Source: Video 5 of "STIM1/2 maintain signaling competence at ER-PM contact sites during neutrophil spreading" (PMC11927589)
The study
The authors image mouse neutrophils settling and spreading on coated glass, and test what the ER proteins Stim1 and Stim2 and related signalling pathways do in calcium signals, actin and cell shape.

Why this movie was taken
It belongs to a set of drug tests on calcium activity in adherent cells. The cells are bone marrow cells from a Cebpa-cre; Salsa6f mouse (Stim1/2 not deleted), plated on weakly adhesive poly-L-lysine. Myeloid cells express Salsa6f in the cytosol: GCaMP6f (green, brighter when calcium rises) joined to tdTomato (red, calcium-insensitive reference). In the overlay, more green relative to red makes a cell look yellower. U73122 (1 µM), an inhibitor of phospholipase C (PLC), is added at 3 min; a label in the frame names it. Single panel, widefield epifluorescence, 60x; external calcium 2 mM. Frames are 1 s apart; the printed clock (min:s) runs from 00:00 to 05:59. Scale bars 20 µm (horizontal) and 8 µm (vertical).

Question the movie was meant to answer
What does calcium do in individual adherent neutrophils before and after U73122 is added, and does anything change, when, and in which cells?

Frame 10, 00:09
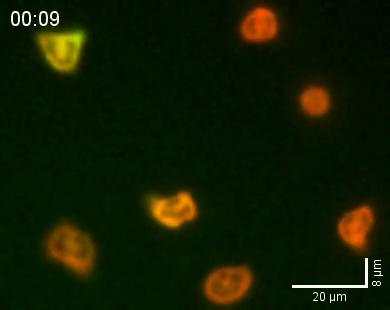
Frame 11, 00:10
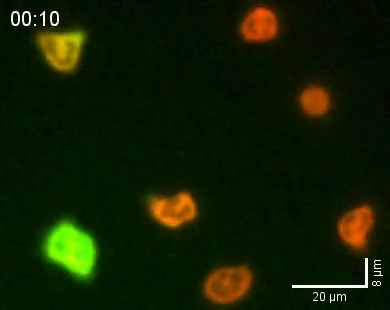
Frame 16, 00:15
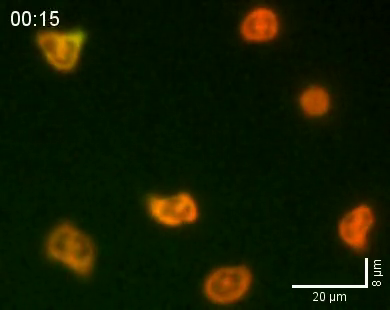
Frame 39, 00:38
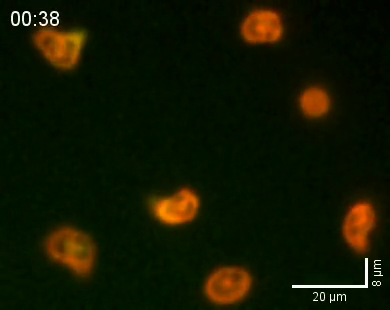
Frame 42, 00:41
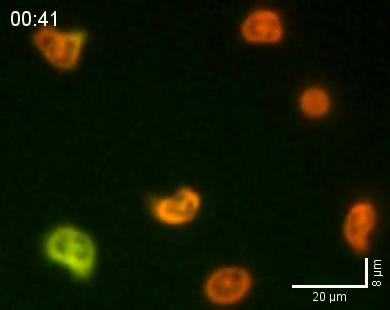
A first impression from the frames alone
Calcium spikes repeatedly start at the tail-like end, and some local rises fail to spread. In the frames, GCaMP6f rises first in the projection while the far side is near rest (about 00:03, 01:02, 01:12, 01:27, 01:41, 02:59), then fills the cell within about a second. Weaker rises at about 01:53 to 02:00 stay strongest there and never fill the cell. At 02:34 no local lead is resolved. A fixed site with both successes and failures suggests a local pacemaker feeding a regenerative wave (inference). The body extends away from the projection, so the site may be a cell rear, whereas calcium signalling in migrating neutrophils is often discussed at the front. Possible causes are ER-plasma membrane contacts with Stim/Orai, local PLC, or stretch-activated entry in a tail under tension.

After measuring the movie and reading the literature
Calcium spikes mostly start at one end
In one neutrophil 9 of 12 calcium spikes rise first on the side with a tail-like projection and one brief rise stays there, but another spike starts on the far side, and in a neighbouring tailed cell 5 of 6 spikes rise first away from the tail.

The tests that would decide the cause cannot be run on these files: no fast two-channel recording of this cell, no channel or contact-site marker, no Piezo1 blocker, no usable knockout spikes. What follows is about where spikes start, not why.

Neutrophils settled on glass fire spontaneous calcium spikes. In the projection cell, 9 of 12 spikes rise first on the tail side, for example +120% tail against +10% far side at 02:59 and +312% against +106% at 01:02; quiet-frame differences never exceed about 9%. Against this, the spike at 02:10 first rises on the far side (+33% against +6%), a small rise at 00:14 is seen only away from the tail, 02:47 is strongest mid-cell, and 02:34 is unresolved. So there is a preferred side, not a fixed site. The strongest point is often the junction of tail and body. One rise, 01:59, is confined to the tail half; it lasts one frame and shows compression edges. The other weak rises reach the far side.

A second tailed cell, at the right edge, leads away from its tail in 5 of 6 spikes. Most of these are cut by the frame border; frame 71 is the clean case (+288% body, +154% tail). With one cell each way, neither 'the rear starts spikes' nor 'a thin tail always seems first' holds as a rule. The upper-right cell shows no start side in 4 resolved spikes.

In other movies, 3 of 4 spikes in the single TIRF cell run from the same end, matching Fig. S1 D, but front and rear are not marked. Video 3 is mixed: 6 of 19 onsets one-sided in its best cell, 0 of 10 in another. Video 1's inspected spike is whole-cell. Video 4 gave none to test.

The source reports waves along the cell axis and told reviewers that they could not be related to directionality. Fig. 3 uses whole-cell traces. Figs 2 and S2 stayed unopened. Abortive and propagating waves from release sites are known elsewhere.

I favour a PLC-dependent regenerative release wave with a cell-specific preferred start side, at about 55%. Silence after U73122 fits release but does not locate PLC. The Orai1 inhibitor had no significant effect in Fig. 3A. The pattern is real in the pixels, small in number, and a new case of a known kind.

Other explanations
(a) Rear-specific pacemaker at ER-PM contacts (Stim/Orai, IP3R), about 12%. For: the projection cell's centroid moves about 6 um toward the side opposite its tail in 3 min; a reviewer describes contact sites at the rear in WT. Against: 5 of 6 spikes in the right-edge tailed cell lead away from the tail; the far-side-first spike at 02:10; Orai1 inhibitor without significant effect in Fig. 3A; authors call the cells not polarized and not in directed migration. Untested: Stim dependence of the site.
(b) Thin-tail geometry, the same influx raising Ca2+ faster where surface/volume is high, about 12%. Against: the right-edge tail is also thin but lags; maximum often at the junction; 3 of 12 spikes not tail-led. Not excluded for the tail-led cell.
(c) Random start sites that happened to fall on one side, about 8%. For: 3 of 12 not tail-led, mixed Video 3. Against: 9 tail-led against 1 far-led.
(d) Stretch-activated entry (Piezo1), about 7%. Untested; silence after the PLC inhibitor argues weakly against.
(e) Artefact (channel shift, resting gradient, stale compression blocks), about 6%. Against: own-baseline normalisation, no field-wide bias, opposite direction next door, no duplicate frames. For: block edges in frames 63 and 120; the one-frame failure is the most exposed.

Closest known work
Nearest opened: PMC11927589 (source; passages and Figs 1, 3, S1). Same: adherent mouse neutrophils, same probe, waves running along the cell axis from one end. Different: no count of start sides, no relation to a tail, no local failure. Left as new: 9 of 12 tail-side starts with one local rise in one cell, and 5 of 6 starts away from the tail in a neighbour. PMC4300085 (opened, passages): abortive and propagating IP3R waves, modelled, with Xenopus oocyte data cited; same success/failure idea, other cell. PMC12354650 (opened, passages): PLCgamma2 needed for spontaneous Ca2+ oscillation in HL60 neutrophil-like cells and recruited to the leading edge; no start-site map in the passages. Abstract or search listing only: PMC7253181, PMC6127726, PMC8302619 (fixed IP3R clusters and puffs), PMC8085234 (leading-edge Ca2+ pulse, TRPM2), PMC6685976 (Piezo1 flickers), PMC6471475 (neutrophil shape-change review, not opened). Jaconi 1991, Lum 2002 and Sundd 2012 are known only as cited in the source. Absence claims are limited to these searches.

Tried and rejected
Rejected after re-checking: 'fixed site' (02:10 spike and the 00:14 rise start on the far side) and 'weak rises never fill the cell' (frame 115). Centroid-shift metric: direction only; it flips sign at frame 120 because the reference peak is itself local, and it fails on merged neighbours, so not used for the main counts. Pooled over that cell its direction consistency is only 0.60, from that flip and the far-led spike. Stim1/2 KO comparison not testable. Start site under U73122 not testable, no spikes remain. First script failed on import.

